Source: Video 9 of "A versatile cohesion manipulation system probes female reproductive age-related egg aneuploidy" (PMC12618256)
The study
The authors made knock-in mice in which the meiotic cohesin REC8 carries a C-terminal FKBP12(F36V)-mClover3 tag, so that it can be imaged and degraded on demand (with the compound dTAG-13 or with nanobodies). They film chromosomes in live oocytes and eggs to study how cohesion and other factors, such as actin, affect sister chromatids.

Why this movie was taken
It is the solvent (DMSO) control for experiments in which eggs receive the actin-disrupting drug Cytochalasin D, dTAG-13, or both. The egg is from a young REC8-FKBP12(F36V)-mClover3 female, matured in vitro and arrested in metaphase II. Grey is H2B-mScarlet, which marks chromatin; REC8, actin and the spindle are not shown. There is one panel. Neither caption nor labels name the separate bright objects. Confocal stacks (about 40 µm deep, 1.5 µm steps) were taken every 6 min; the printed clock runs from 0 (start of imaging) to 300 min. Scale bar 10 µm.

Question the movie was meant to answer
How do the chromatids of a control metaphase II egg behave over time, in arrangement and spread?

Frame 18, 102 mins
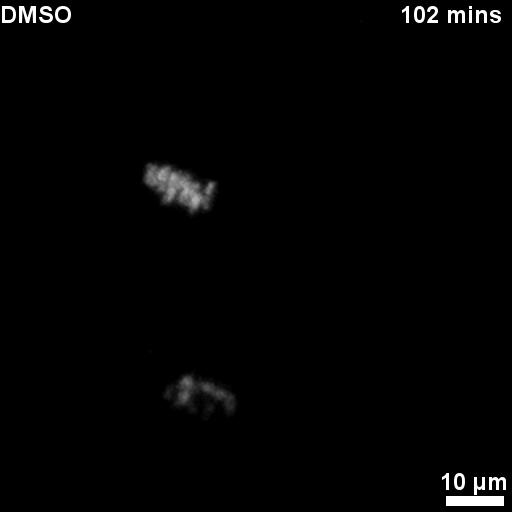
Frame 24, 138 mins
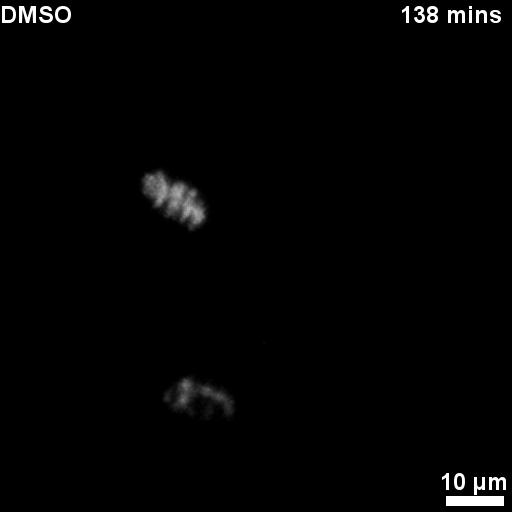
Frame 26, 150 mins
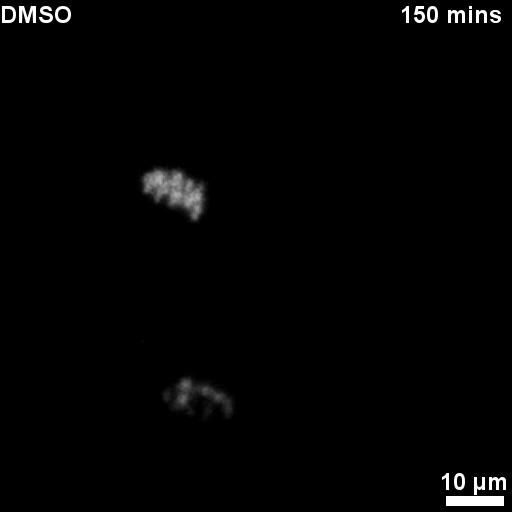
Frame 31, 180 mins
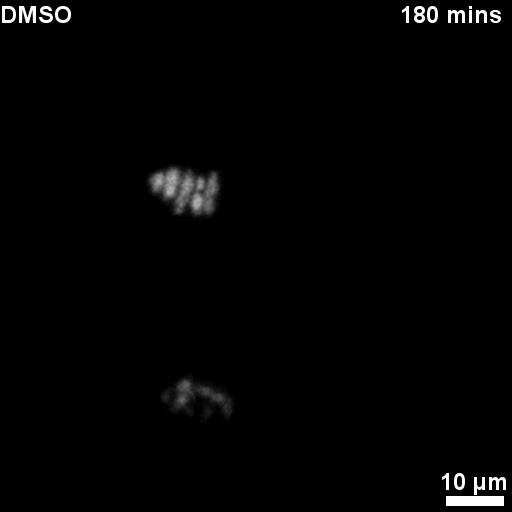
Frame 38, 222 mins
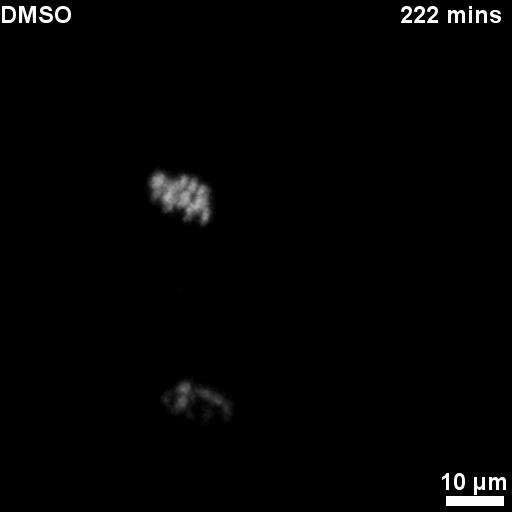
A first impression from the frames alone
The plate briefly expands in both length and breadth, then re-forms as a very regular array. Seen: the plate is short and fairly compact at 150 min, about 11-12 µm long. At 162 min it is ragged, about 14 µm long and about 9 µm across, with chromatin projecting at both ends and from one face. By 168 min it is an unusually orderly set of parallel bars about 13 µm long, and by 180 it is about 12 µm long. Inference: tipping a rigid, roughly round disc in depth can broaden its projection but should not also lengthen it. This episode is therefore the best candidate in the movie for real, many-chromosome loosening and recongression. It may reflect a brief loss of balanced kinetochore tension, a microtubule rearrangement, or splaying of loose arms. That disorder comes just before one of the most ordered frames hints at a reset, but one event cannot establish this.

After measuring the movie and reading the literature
A control egg's chromosome plate briefly looks ragged
In one control mouse egg the row of chromosomes looks wide and ragged in a single frame and settles over about half an hour, probably because the plate tilts towards the camera while at least one chromosome shifts, and swings as large occur in both other solvent-control eggs examined.

The test that would settle this, 3D shape with a spindle or kinetochore marker, cannot be run on a projection of chromatin alone. What follows separates one seen event from an inferred cause.

An egg arrested in metaphase II holds its chromosomes on a plate, here viewed nearly edge-on. Between 150 and 162 min the plate broadens from 6.6 to 9.0 µm, the broadest of 51 frames at 4 of 4 thresholds, and its hull grows by 46%, the only frame above 1.3 times the median. Length rises from 11.8 to 13.4 µm, but from an unusually short frame to a value seen early in the movie; second-moment length is ordinary. Length recovers by 168 min, width only by about 192. Drift and blur are unlikely.

The claimed sequence of disorder then striking order does not hold well. Frame 29 ranks 12th of 51 for bar contrast; frames 30 and 31 rank highest, but frame 27, before the ragged frame, ranks 4th.

Tilt explains most of the broadening: the plate turns 17° in the image at the same time, overlap falls, and two tiers of bars follow. One bar also projects 5.2 µm for a single frame, and the two steps into frame 28 are the poorest in-plane fits of 50. In 900 simulated rigid turns all three observed changes occur together in 5; relative to the movie median, 41 match length and hull. I therefore favour tilt plus a brief shift of at least one chromosome (60%) over rigid turning alone (25%). Collective loosening (10%) has against it that just one piece is counted beyond 3.8 µm and nothing detaches, although widening survives removal of thin protrusions at two thresholds.

Swings of similar or larger size appear in 2 of 2 other solvent controls: bodies leave and rejoin the plate in Video 5, and width spans 5.4-10.4 µm in Video 13. The Gephyrin control varies less.

The source paper measures scattering volume but plots egg averages, near 1 for DMSO in Figs 2, 4 and 6; I found no comment on single episodes. The nearest paper opened, PMC9858517, reports misaligned chromatids commonly returning to the equator after partial Rec8 loss; PMC6680117 describes stable metaphase II centromere positions. What remains new is one ambiguous shape change in one egg: a modest, largely geometric result.

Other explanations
1. Rigid rotation only, 25%. For: 20-30° of tilt alone gives mean width gains of 1.7-3.3 µm and hull x1.21-1.36; correlations like those seen arise from tilt plus spin. Against: all three observed changes together in 5 of 900 draws; a single bar in a single frame.
2. Loosening of many chromosomes with recongression (first reader), 10%. For: worst in-plane fits, low solidity. Against: only 1 piece lies beyond 3.8 µm at frame 28; 0 of 51 frames show detachment under a check's segmentation; second-moment length ordinary; bar contrast at frames 27-28 above the movie median; width outlasts the ragged frame. Projection hides depth, so not excluded.
3. Motion during the stack or another artefact, 5%. For: strongest in one frame; stack duration not found in the passages read. Against: sharp frame, steady polar body, ordinary centroid step, width still raised afterwards.
A 'tension reset' is untested: no kinetochore or tubulin signal.

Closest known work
Nearest: PMC9858517 (opened, passages; Sci Adv 2023). Live 3D imaging of mouse metaphase II eggs: about 62% of misaligned chromatids return to the equator within 3 h in eggs with F-actin, after partial Rec8 loss. Same: excursion and return during arrest. Different: separated single chromatids and weakened cohesion, not a plate-wide shape change in an untreated control.
PMC6680117 (opened, passages; EMBO Rep 2019): metaphase II centromeres hold stable positions, mean speed 0.1 µm/min, maximum distance from the equator 1.9 ± 0.6 µm. Speaks against collective loosening as routine, but tracks centromeres rather than arms.
PMC8448345 (abstract only): spindle positioning and rotation in metaphase II; background.
PMC3149067 (abstract only): chromatid scattering in prolonged mitotic metaphase; not a reversible event as described.
Left as new: only one unexplained single-frame shape change.

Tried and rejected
Drift, defocus and smear: rejected as main cause. Threshold choice: width robust at 4 of 4; threshold 80 fragments the plate, so its length is unusable. Removing protrusions by opening: at thresholds 25 and 40 the body still widens (1.6, 0.9 µm) and lengthens (1.4, 0.8 µm), which supports a change beyond a single bar, whether tilt or rearrangement; at 60 and 80 the opened length falls instead. Length and width do not rise together in general (r -0.30; second-moment -0.73). Order following disorder: not upheld by bar contrast. Rigid turning: first toy model (8 draws per setting) suggested the observation lay just outside it; 900 further draws with a larger plate reached it in 5, so it stays possible. Rigid-fit correlation across movies: main 4 of 50 steps below 0.935, Video 5 20 of 40, Video 13 11 of 40, but noise and frame interval differ, so not used as evidence of repetition.

